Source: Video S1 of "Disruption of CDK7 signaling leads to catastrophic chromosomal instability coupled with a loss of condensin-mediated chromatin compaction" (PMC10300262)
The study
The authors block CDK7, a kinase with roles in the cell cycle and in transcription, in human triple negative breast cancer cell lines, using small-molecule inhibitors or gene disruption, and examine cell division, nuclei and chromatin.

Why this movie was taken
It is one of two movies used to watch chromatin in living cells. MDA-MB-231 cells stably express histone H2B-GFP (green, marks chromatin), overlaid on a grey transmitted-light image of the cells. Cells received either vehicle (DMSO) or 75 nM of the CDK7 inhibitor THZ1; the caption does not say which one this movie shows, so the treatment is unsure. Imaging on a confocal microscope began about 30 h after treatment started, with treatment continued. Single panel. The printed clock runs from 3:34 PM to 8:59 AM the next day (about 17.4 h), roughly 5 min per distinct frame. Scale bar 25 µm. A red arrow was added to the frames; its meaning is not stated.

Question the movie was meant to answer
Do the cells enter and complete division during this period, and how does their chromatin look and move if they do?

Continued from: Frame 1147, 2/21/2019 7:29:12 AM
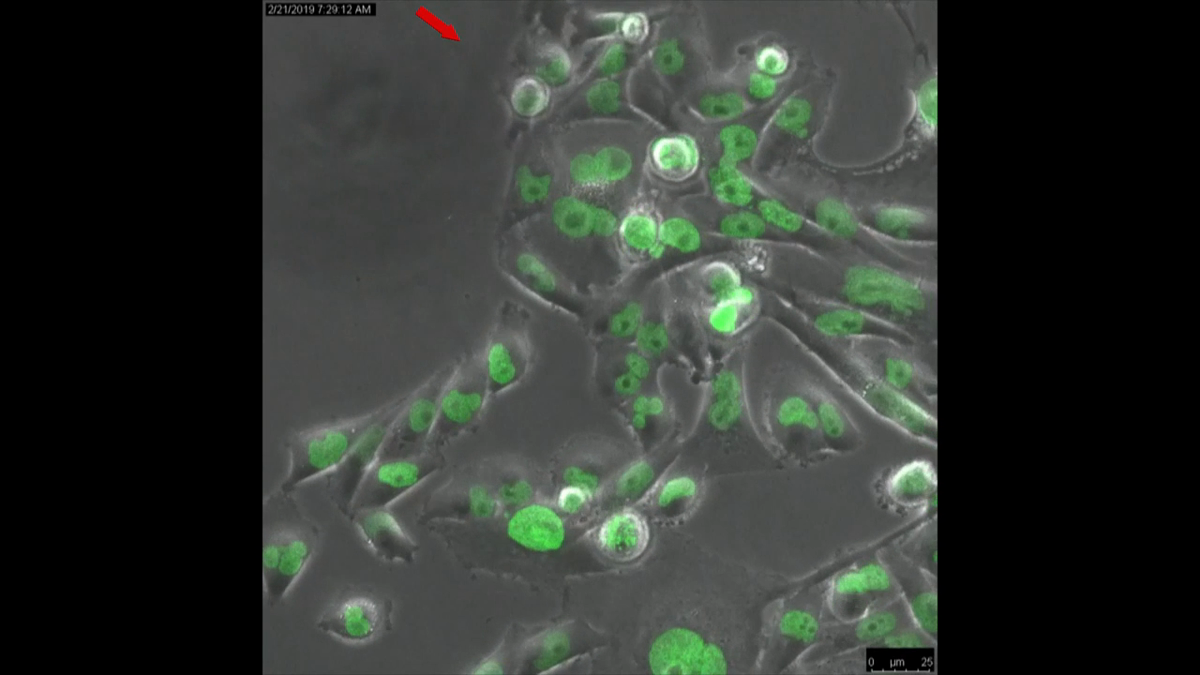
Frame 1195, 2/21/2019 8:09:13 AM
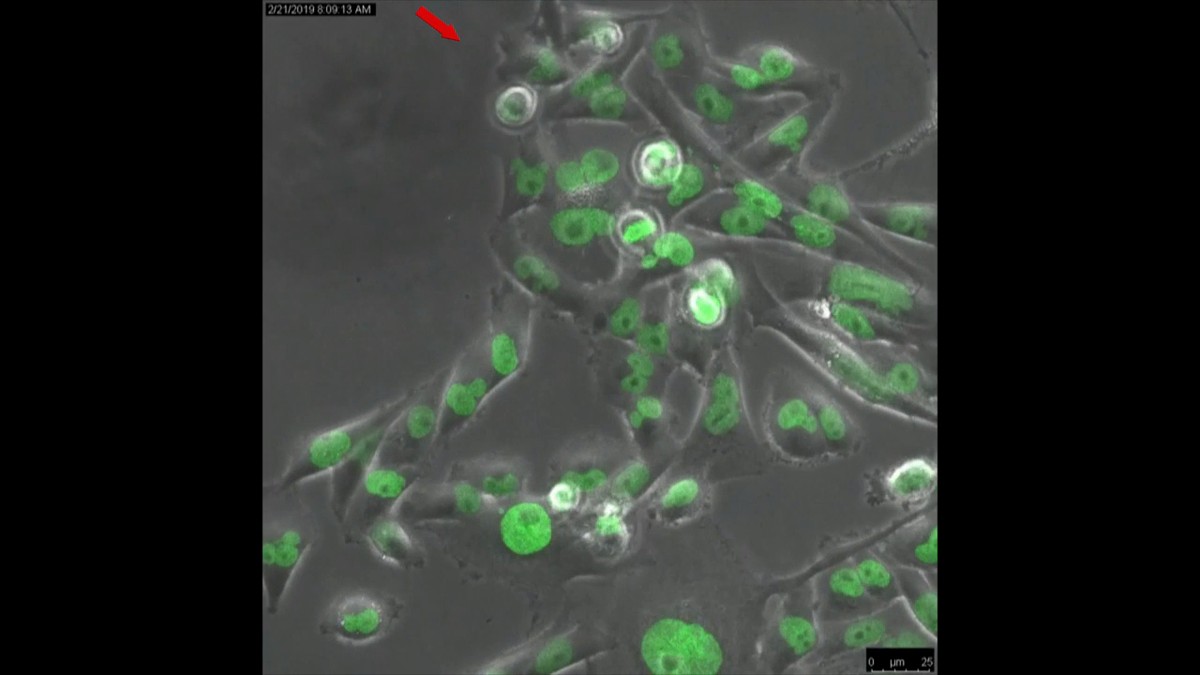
Another cell advances through mitosis and a second separates its chromosomes. The rounded cell flanking the multinucleated one, smooth-nucleated at 7:29, has coarsely clumped H2B-GFP by 7:34, so mitotic entry is now clear. The clumps gather into an irregular bar by 7:49 and a compact plate by 8:09, fitting spindle capture and alignment; anaphase has not come yet.

The cell beside the large folded nucleus stays clumped until 7:54, and by 7:59 its chromatin has parted into two compact sets as the cell loses its round outline. This anaphase comes about 35 minutes after condensation. The sets lie close together in an irregular, blebbing body and by 8:09 overlap almost completely, so furrowing cannot be judged.

The very bright sister masses now appear as one mass, so overlap or furrow regression is still unresolved. The lagging upper-right daughter flattens by 8:09, completing re-adhesion. At the lower right, the stacked sisters settle into two neighbouring cells: each has its own broad nucleus, and a phase-bright boundary runs between them from about 7:34. Their earlier single outline was therefore probably overlap, and cytokinesis appears to have succeeded.

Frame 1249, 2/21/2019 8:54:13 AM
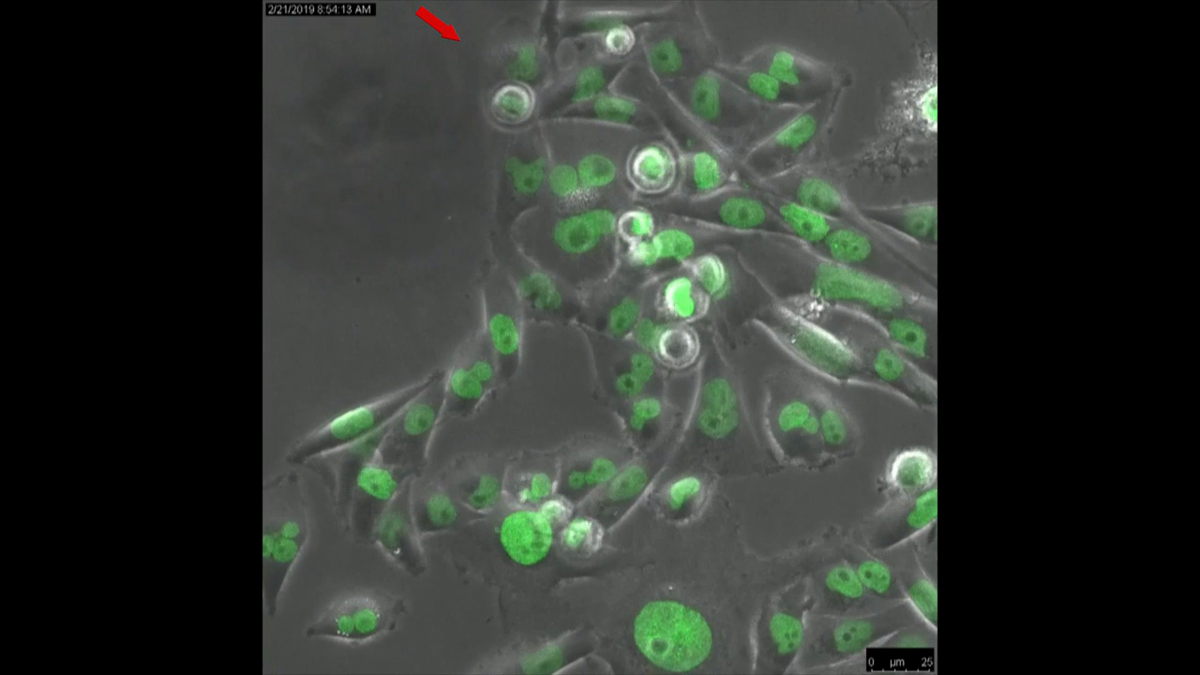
The cell flanking the multinucleated one now divides: its H2B-GFP plate parts into two parallel sets by 8:14, about 40 minutes after condensation was evident. It blebs against its neighbour, and by 8:54 two small rounded bodies hold compact chromatin, consistent with prompt APC/C release and furrowing, though abscission is unresolved. Beside the large folded nucleus, the blebbing mass left by the 7:59 anaphase resolves into two small bodies, probably the daughters; one set of chromatin is partly hidden by that nucleus.

The very bright sister masses remain one notched mass inside a single round outline, with the dim neighbour now distinct. Furrow regression would explain this, but the lower-right sisters also shared one outline for over an hour before lying side by side, so stacking remains as plausible. The round pair left by the 2:24 anaphase has still not re-spread. An unlabelled cell rounds by 8:39, but its chromatin cannot be assessed.

After 17 hours, cells still enter mitosis and separate chromosomes, most within an hour of their chromatin clumping. This fits vehicle, or CDK7 inhibition too weak to block mitosis.

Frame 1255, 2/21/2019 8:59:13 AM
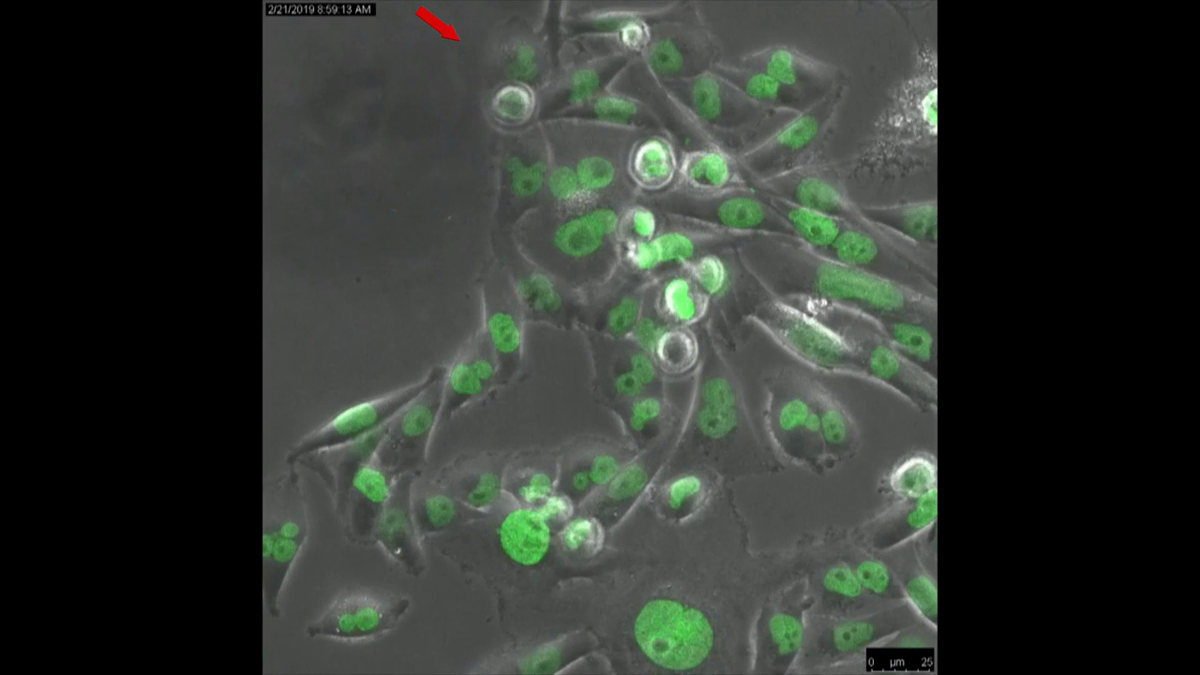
One more cell lets go of the substrate in these five minutes, while no division is clearly completed. Beside the round cell near the multinucleated one, a flattened neighbour contracts into a bright-edged, rounded body. Its H2B-GFP is indented around a dark hole but not clumped into chromosomes, so this could be early mitotic rounding or the reversible loss of adhesion seen in other cells. The round cell next to it now shows two chromatin lobes. It came from the 2:24 anaphase and has stayed round since, so these are more likely the two sister nuclei coming into view than a new anaphase, and whether they share one cell cannot be settled before the movie ends.

The newest daughters next to the multinucleated cell keep compact chromatin, as expected so soon after anaphase. The very bright notched mass also persists, leaving furrow regression unproven. The largest nucleus near the bottom, about 33 µm across, keeps its size and smooth outline without condensing, so it remains in interphase. The treatment is still unidentified.

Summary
These MDA-MB-231 cells cycle between spread, migrating interphase and rounded mitosis, and H2B-GFP reports how their chromatin packs and separates. Most cells begin rounded or ragged at 3:34 PM and are well spread by 8:44 PM, probably because adhesion is recovering. Against this background, cells keep dividing asynchronously. Seventeen chromosome separations are visible: 3:54, 4:04, 5:19, 8:34, about 10:04 and 10:19 PM, then 12:39, 2:24, 2:59, 3:34, 3:54, 5:09, 5:49, 6:34, 6:44, 7:59 and 8:14 AM. Typically chromatin clumps and parts into two sets 25 to 50 minutes later; two cells took about 75 to 80. Rounding is a looser clock: it usually leads anaphase by 35 to 55 minutes, but by about 80, 90 and 110 minutes in three cells, and several rounded cells simply re-spread. Furrowing follows within about 10 minutes where it can be seen, and many daughters bleb, flatten and regain dim, broad nuclei. This order fits the known rise of CDK1 activity, then APC/C-driven cohesin cleavage and cyclin B loss. The multinucleated cell with ringed nuclei and the very large nuclei show no mitotic condensation while in view.

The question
Yes: cells enter mitosis, condense and align their chromatin, and separate it throughout the 17 hours. The clearest sequences are 4:59–5:19 PM, 8:09–8:44 PM, 2:14–3:04 AM, 3:29–4:04 AM and 5:04–5:14 AM. Many daughters that could be followed formed separate interphase nuclei, as between 8:54 and 9:39 PM, so division usually appears to succeed, although abscission is not resolved. The very bright pair, and the pair from the 2:24 AM anaphase, end inside single round outlines and may have failed. The movie therefore answers entry and chromosome separation clearly, and completion partly. In the companion movie, about 18 hours recorded a day later by its clock, no paired, parallel chromatin sets were found. This one is therefore probably the vehicle, but the label is missing, the companion's reporter is brighter, and weak inhibition here cannot be excluded.

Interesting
1. The multinucleated cell regroups its nuclei. A ring around a granular centre becomes two groups flanking it by about 12:44 AM, without condensation. The centre may be clustered centrosomes and organelles, with microtubule motors moving the nuclei. The rearrangement is clear, the mechanism a guess. Labelling centrosomes and microtubules, then inhibiting dynein, would test it.

2. Sister cells can appear to fuse after anaphase. The lower-right daughters of 2:59 AM share one outline from about 5:49 to 7:19, yet then lie side by side with a boundary between them, so they had probably stacked. The very bright pair after 7:19 AM, and the 2:24 AM pair, round for hours, could be the same or true furrow regression. I am unsure which. Three-dimensional imaging with membrane and midbody markers would decide.

3. Letting go of the substrate and condensing chromatin can come apart. The topmost cell rounds at 11:54 PM, flattens from 12:34 to 1:34 AM, rounds again by 1:44, and compacts its chromatin only by 3:04, dividing by 3:34. The order is secure; unstable adhesion or an aborted mitotic entry could explain it. A CDK1 activity sensor with a focal adhesion marker would separate the two.

